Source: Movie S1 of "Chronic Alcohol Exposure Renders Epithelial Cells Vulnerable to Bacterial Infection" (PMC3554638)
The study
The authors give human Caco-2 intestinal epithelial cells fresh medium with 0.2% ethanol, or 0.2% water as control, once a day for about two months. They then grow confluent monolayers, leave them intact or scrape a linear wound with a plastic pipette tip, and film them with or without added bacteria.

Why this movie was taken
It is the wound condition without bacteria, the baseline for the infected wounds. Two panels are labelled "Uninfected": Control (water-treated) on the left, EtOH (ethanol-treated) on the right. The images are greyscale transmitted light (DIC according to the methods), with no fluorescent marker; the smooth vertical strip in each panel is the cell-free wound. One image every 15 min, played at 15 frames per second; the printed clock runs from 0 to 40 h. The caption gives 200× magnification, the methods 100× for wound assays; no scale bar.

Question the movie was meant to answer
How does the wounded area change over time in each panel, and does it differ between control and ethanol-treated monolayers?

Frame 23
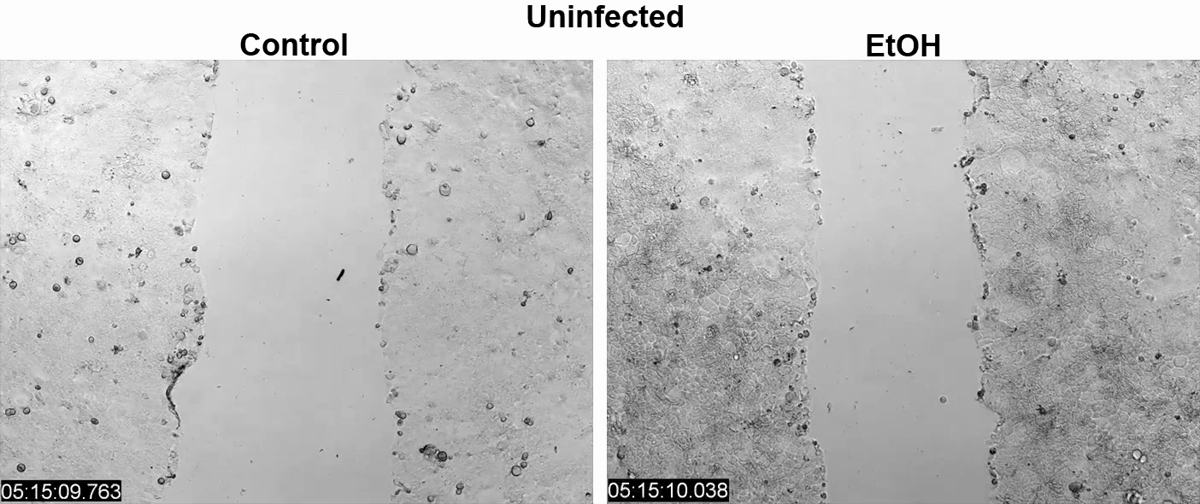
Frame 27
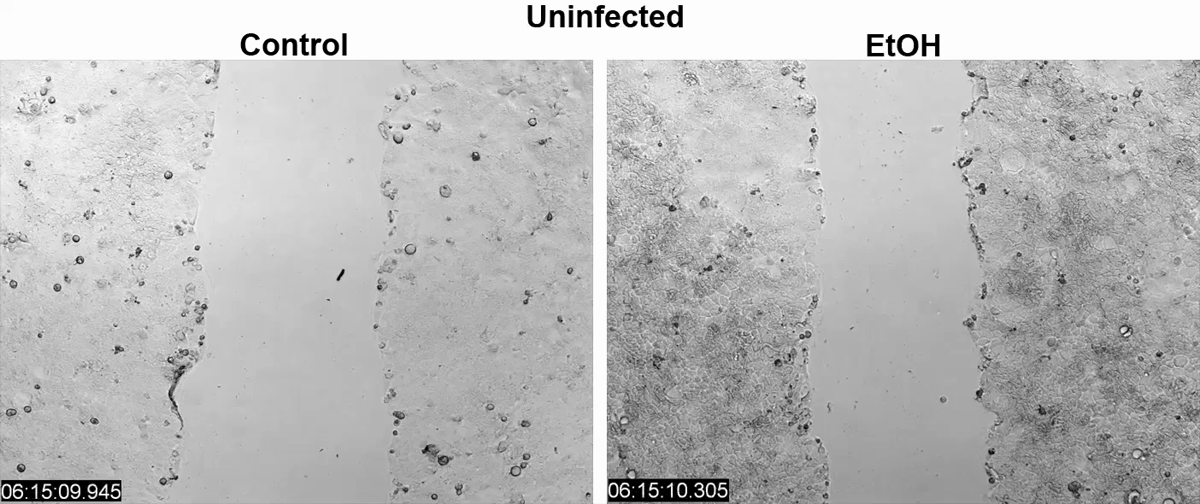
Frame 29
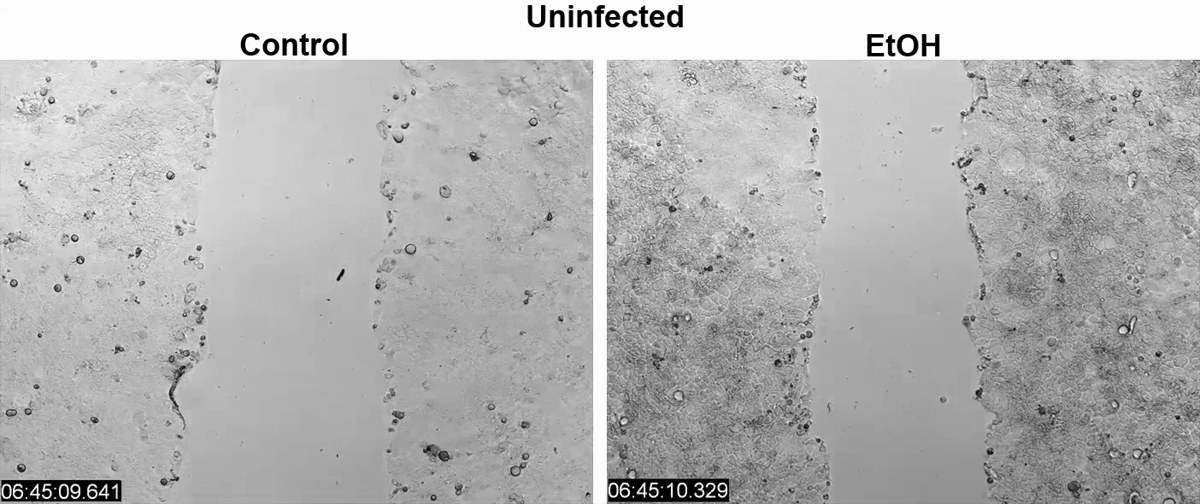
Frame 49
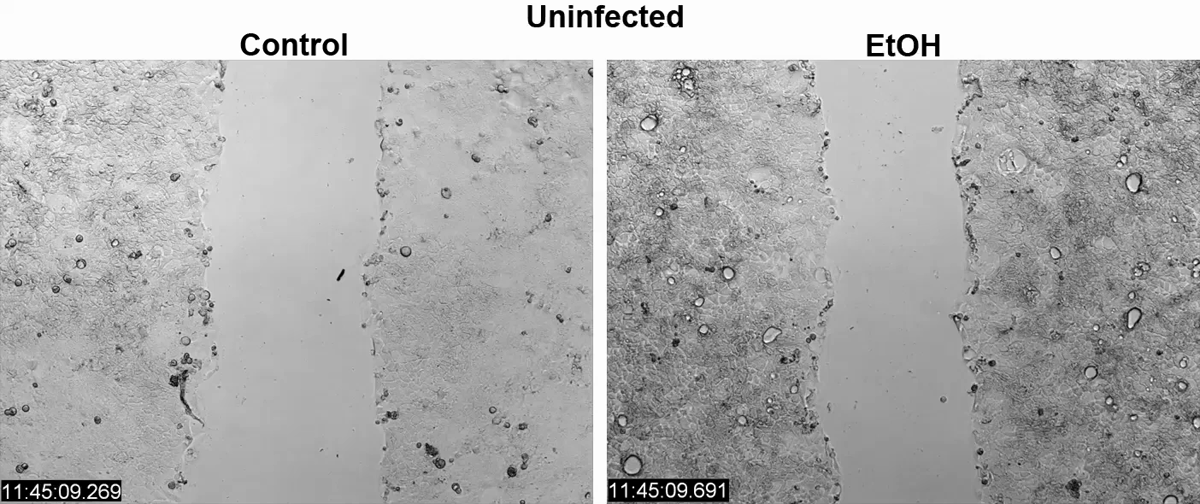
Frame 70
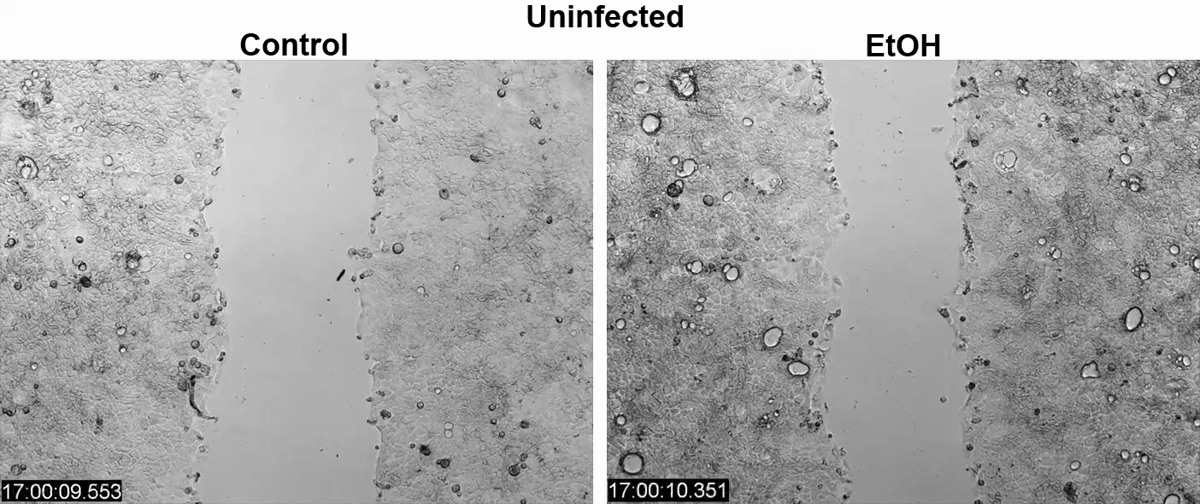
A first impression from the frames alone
Same two-step change in both sheets, cell outlines sharpening and then clear bodies filling, starting about 10 h earlier with ethanol. Seen: the ethanol interior shows crisp cobblestone outlines by about 3-5 h, and clear dark-rimmed bodies multiply from about 6-8 h. The control interior stays smooth until about 16 h, then sharpens, and its bodies multiply from about 17 h. The shared order with a time offset suggests one programme running at two paces rather than an ethanol-only feature. Known: Caco-2 sheets pump ions and water basally and can form domes. Inference: sharpening may report cells doming, lifting slightly or changing height before fluid collects, and chronic ethanol may bring this forward. Focus drift could cause the sharpening, but hardly the filling. One field per condition.

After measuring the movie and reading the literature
Gut cell sheets sharpen, then form clear blisters
In one uninfected wound movie, cell outlines begin to sharpen and clear blister-like bodies then multiply on all four sides of two wounds, earlier in the one ethanol field than in the one control field, but the two sides of the control already differ by about five hours, and of two other (infected) control-ethanol pairs one shows an ethanol lead and one does not.

Two tests this claim needs could not be run: no movie gives cell height or fluid, and no second uninfected control-ethanol pair was available among the movies opened. Cause is therefore inferred.

Epithelial sheets pump fluid towards their underside and can lift into domes (known; PMC10690596). The first reader saw outlines sharpen and clear bodies follow, about 10 h earlier with ethanol.

Seen: outline contrast rises 2.8 to 6 fold in 4 of 4 half-sheets of this movie while the bare wound stays flat. It passes 40 at 12.5 and 18.0 h in control and 5.0 h on both ethanol sides; bodies pass 5 per 100,000 pixels at 15.0, 19.5, 7.5 and 7.5 h. So outlines lead by 1.5-2.5 h in 4 of 4. At a higher contrast threshold the lead is gone in 3 of 4, and at 60 bodies come first in all 4. Sharpening starts first and then overlaps with filling; it is not two clean steps.

Focus drift is a poor account: wound-floor specks show no common trend, though single ones drift by up to about 30%, and debris on the sheet is crisp from the start. I infer growing cell relief. The bodies grow, fuse and collapse as domes do, but small ones could be vacuoles or lumens.

The ethanol lead is real in this pair of fields (7.5-13 h), yet the two sides of one control field differ by 4.5-5.5 h, the control left side begins rising at 7-8 h, and ethanol was already twice as textured at the start. Elsewhere the lead is 1 of 2, both infected: in S4 ethanol begins with bodies and control does not, in S3 both go together. S8 reuses these fields; its Recovery sheet, two weeks off ethanol, is already sharp and blistered at time 0. Methods add that 20% more ethanol cells were seeded, though counts are said to match.

Sharp spots hardly predict where bodies form (percentiles 0.57-0.59 in three half-sheets, 0.68 in one), so the link is sheet-wide.

The paper does not discuss this; Figs 1B and 5A show the bodies unmarked. Caco-2 clones are known to mature at different rates (PMC8695537). I commit to ordinary doming after a relief change, timed mainly by sheet state (0.55-0.65); an ethanol effect stays possible (0.3). Density-matched, uninfected replicates with z-stacks would decide.

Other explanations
1. Ethanol itself brings the sequence forward (about 0.3). For: lead in S1 and in S4, i.e. 2 of 3 independent pairs (1 uninfected, 1 infected). Against: S3 shows none; 5 h spread in one control field; Recovery is not intermediate but most advanced; seeding confound; lower TER and membrane ZO-1 in EtOH would be expected to hinder filling.
2. Focus drift makes outlines sharpen (about 0.1). For: no z-stack; single specks drift by up to about 30%. Against: no common trend in specks, debris on the sheet crisp throughout, the two sides of one image change about 5 h apart. Cells rising into a fixed plane would be a height change.
3. Exposure or scaling (<0.03): brightness steps do not match the slow rise, and the measure is divided by local background.
4. Bodies are vacuoles or intercellular lumens rather than domes: small ones cannot be told apart (about 0.3 for a mixture); fusion and sudden loss favour domes for the large ones.
5. Sharpening marks where bodies will form: texture 2 h before a new body against random sites, percentile 0.59 (n=47), 0.57 (36), 0.68 (61), 0.57 (68); SE 0.05, 0.05, 0.03, 0.03. Weak; only E-left is clear.
6. Infection drives S3 and S4: cannot be excluded; it does not explain S1.

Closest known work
PMC10690596 (opened, passages), the nearest: domes form as epithelial cultures reach high confluence, from apicobasal fluid pumping under the sheet, and cells in domes stretch. Same: fluid-filled domes in confluent sheets. Differs: AFM mechanics; in the passages read there is no ethanol and no outline sharpening ahead of domes.
PMC8695537 (opened, passages): two Caco-2 clones mature junctions at different rates after confluence, and cell number affects TEER. Same: Caco-2, shared order with different timing. Differs: days not hours, no domes or transmitted-light change in passages read, no ethanol.
PMC9064079 (abstract only): domes as a sign of vectorial transport in kidney cells. PMC5153649, PMC3339854 (abstracts only) and PMC5727288 (abstract only): ethanol and intestinal barrier, no domes mentioned.
Left as new: only the early outline sharpening ahead of doming, and its earlier start in this ethanol field. Seven title-and-abstract searches found neither; that is a limited search.

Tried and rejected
First body-counter script gave no output, replaced. Focus drift: 12 specks, no common trend, some later overrun. A wave from the wound: control tiles near and far reach threshold together (left 11.75 v 11.6 h; right 17.9 v 17.4 h), though the thin margin is late. Local seeding of bodies by sharpening: weak. Two clean steps with a fixed lag: rejected, the lag vanishes or reverses at higher thresholds. S8 as a replicate: rejected, same fields. Cell density was not measured.

